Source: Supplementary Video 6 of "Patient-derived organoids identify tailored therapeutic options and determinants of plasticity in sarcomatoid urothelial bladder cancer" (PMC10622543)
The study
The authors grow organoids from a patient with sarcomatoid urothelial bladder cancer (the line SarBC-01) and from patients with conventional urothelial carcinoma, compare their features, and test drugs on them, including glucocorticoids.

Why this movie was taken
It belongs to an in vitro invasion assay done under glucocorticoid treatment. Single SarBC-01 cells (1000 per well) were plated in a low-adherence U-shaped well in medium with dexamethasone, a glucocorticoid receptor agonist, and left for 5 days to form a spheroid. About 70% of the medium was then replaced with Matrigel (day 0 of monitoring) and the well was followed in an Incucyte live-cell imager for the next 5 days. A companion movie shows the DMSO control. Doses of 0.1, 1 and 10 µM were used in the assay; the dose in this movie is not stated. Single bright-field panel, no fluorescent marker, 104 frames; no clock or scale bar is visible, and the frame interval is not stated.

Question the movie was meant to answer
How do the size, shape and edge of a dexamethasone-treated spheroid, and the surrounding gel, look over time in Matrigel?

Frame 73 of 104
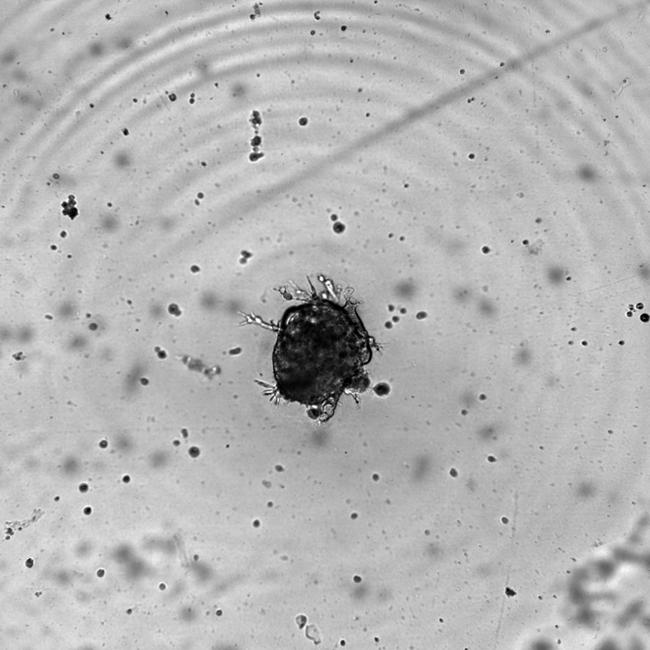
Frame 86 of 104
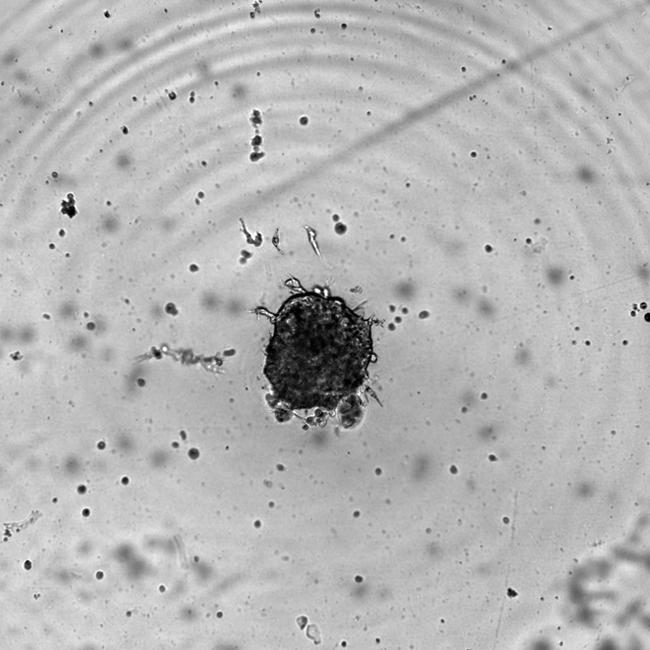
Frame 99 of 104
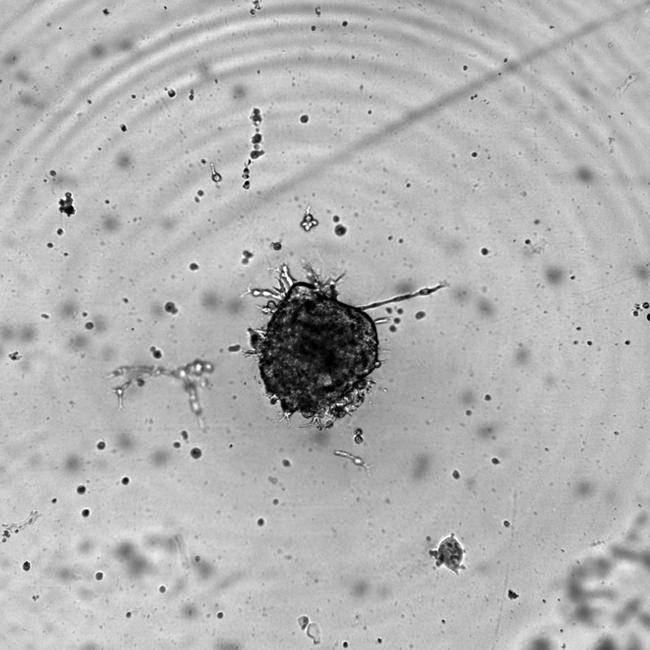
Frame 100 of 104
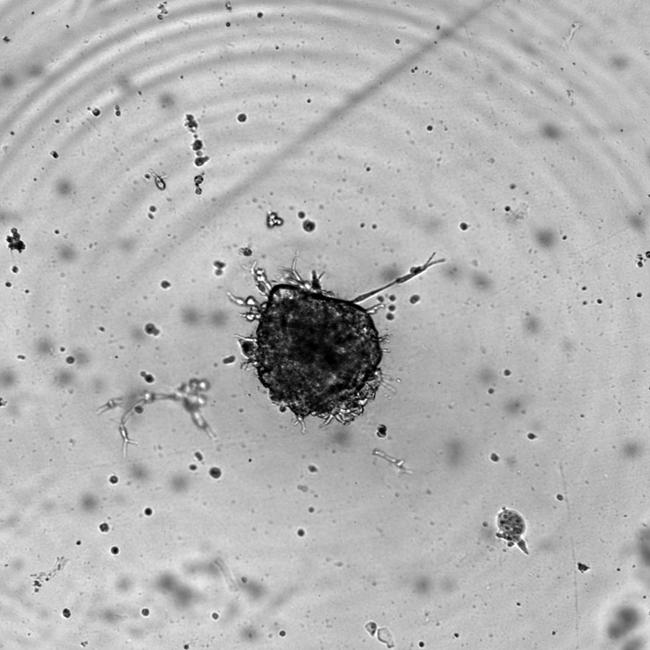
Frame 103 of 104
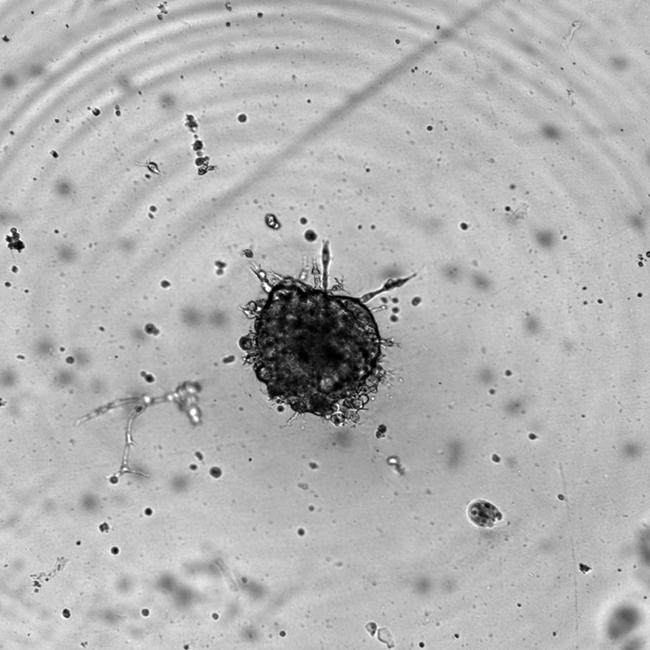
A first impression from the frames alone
A large granular body leaves as one unit and moves by alternating spread and rounded states. Frames: the granular lobe at the lower edge becomes a triangle with pointed corners (frame 88). It is then round on a thin trailing tether (91), nearly stationary (94), spiky (97-99), round with one tail (100), and round again after moving (103). It travels over a spheroid-width and is far larger than the top escapees. Knowledge: carcinoma cells can switch between integrin-dependent mesenchymal and low-adhesion amoeboid movement, and sarcomatoid tumours can contain giant cells. Inference: this may be a polyploid giant cell that switches mode repeatedly, a compact cluster, or a fusion product. Such an escapee under a glucocorticoid is not explained by the background.

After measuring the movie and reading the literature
Large granular body crawls off, gathering debris specks
In one drug-treated well, one large, grainy body left a tumour spheroid and crawled about a spheroid width through the gel while changing shape, and three of five debris specks close to its path disappeared as it arrived; whether it is a tight group of cells or one giant cell could not be tested.

What cannot be settled comes first: this is one body in one dexamethasone well, in bright field, so neither cell number nor movement mode can be tested directly.

The body itself is real. It is visible from frame 83 to 103. Between frames 89 and 99 it moves 122 px net, against a spheroid 115-124 px wide, while the background stays still to within 0.3 px. It passes through triangle, round, oval, pointed and knobbed forms, and a thin trail stays in the gel behind it. One correction: between frames 99 and 100 the field rotates by 12 degrees, so much of the late jump is a plate shift.

'Mode switching' is not shown. Step size does not follow shape (n = 15, imperfect outlines, weak test). Three dots near the body shifted by 6-10 px as it approached or passed, which hints at adhesion and traction, but no gel movement was found 40 px or more away.

Full-rate frames add two things. Similar round lobes move along the spheroid edge for some 50 frames beforehand, and one still, dark neighbour disappears as a lobe reaches it, leaving a larger two-lobed body. Also, debris is lost near the path: 3 of 3 strong dots within 40 px, against 0 of 8 at 40-100 px and 2 of 99 further off. The claim is narrow: two weaker dots near the path were not taken, making 3 of 5, and 9 of 11 faint sites stayed. The test was chosen after seeing the dots go. Pick-up is likely; swallowing is untested.

What is it? My best guess is a compact cell cluster (about 55%): it is roughly 80-100 um wide on an unconfirmed scale, mulberry-like, and in the DMSO well one group of elongated units gathers into a similar ball. A single giant cell (about 28%) is not excluded; the internal spot count was too unstable to decide. Two comparable compact bodies in DMSO mean nothing ties it to the drug. The urothelial lines showed no mover.

The paper reports whole-spheroid area and reduced invasion and, in what I read, does not describe the body. The nearest paper I opened concerns motile giant prostate cancer cells (PMC10338627); cluster migration and coalescence in 3D is known from PMC10483614 (abstract only). I judge this one new case of a known kind. Membrane and nuclear dyes, labelled debris and replicate wells would decide.

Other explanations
1. One very large (polyploid or fused) tumour cell with vacuoles or swallowed material, about 28%. For: smooth single outline, single tether, moves as a unit, debris lost near it. Against: roughly 80-100 um is extreme for one rounded cell; lobes; cluster-like gathering in the DMSO well. Not excluded.
2. A macrophage-like host phagocyte, about 4%. For: debris loss. Against: invasion assay used passages 40 and 50; very large size.
3. Mesenchymal-amoeboid switching as the cause of the shape changes, in whichever body this is, about 12%. For: round and pointed shapes do alternate. Against: shape does not predict step size (weak test, n = 15); nearby dots shift, though that evidence is also small. Untested by inhibitors.
4. Passive drift, recoil or plate movement for frames 88-99, under 2%. Against: background still to 0.3 px, turning path. It does explain much of the raw 99-100 jump.
5. Debris loss from focus change or washing rather than pick-up, about 8%. Against: other dots kept, 8 of 8 at 40-100 px. For: 2 of 99 far dots were also lost; two near dots were kept.

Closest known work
OPENED: PMC10338627 (passages): cisplatin-induced polyaneuploid giant prostate cancer cells are more motile than parental cells. Same: large motile cancer units. Different: single drug-induced cells tracked without a 3D spheroid; here one granular body of unknown cell number leaves a spheroid in Matrigel.
ABSTRACT ONLY, closest to my reading: PMC10483614: cancer cell clusters move directionally and coalesce in 3D through protrusions. Same: cluster movement and joining. Different: no glucocorticoid; abstract does not mention debris.
ABSTRACT ONLY: PMC5354266, PMC13286362, amoeboid cancer movement, rounded but low-adhesion; PMC4631112, cell cannibalism in fixed animal tumours.
LEFT AS NEW: one sarcomatoid bladder example with debris loss along its path. The glucocorticoid and amoeboid search showed no match; that is not proof of absence.

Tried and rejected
Drift and recoil. Raw positions across frames 99-100 (field rotation). First threshold segmentation merged with background; local outlines still fail at 88 and include shadow at 99-103. Internal spots as a cell count: 6-11 between frames, rejected. Low-threshold dot test: 9 of 11 near sites kept, against general clearance; strong-dot test was run after seeing dots vanish. Field-wide gel pull: none at 40 px or more. Shape-step link: none.

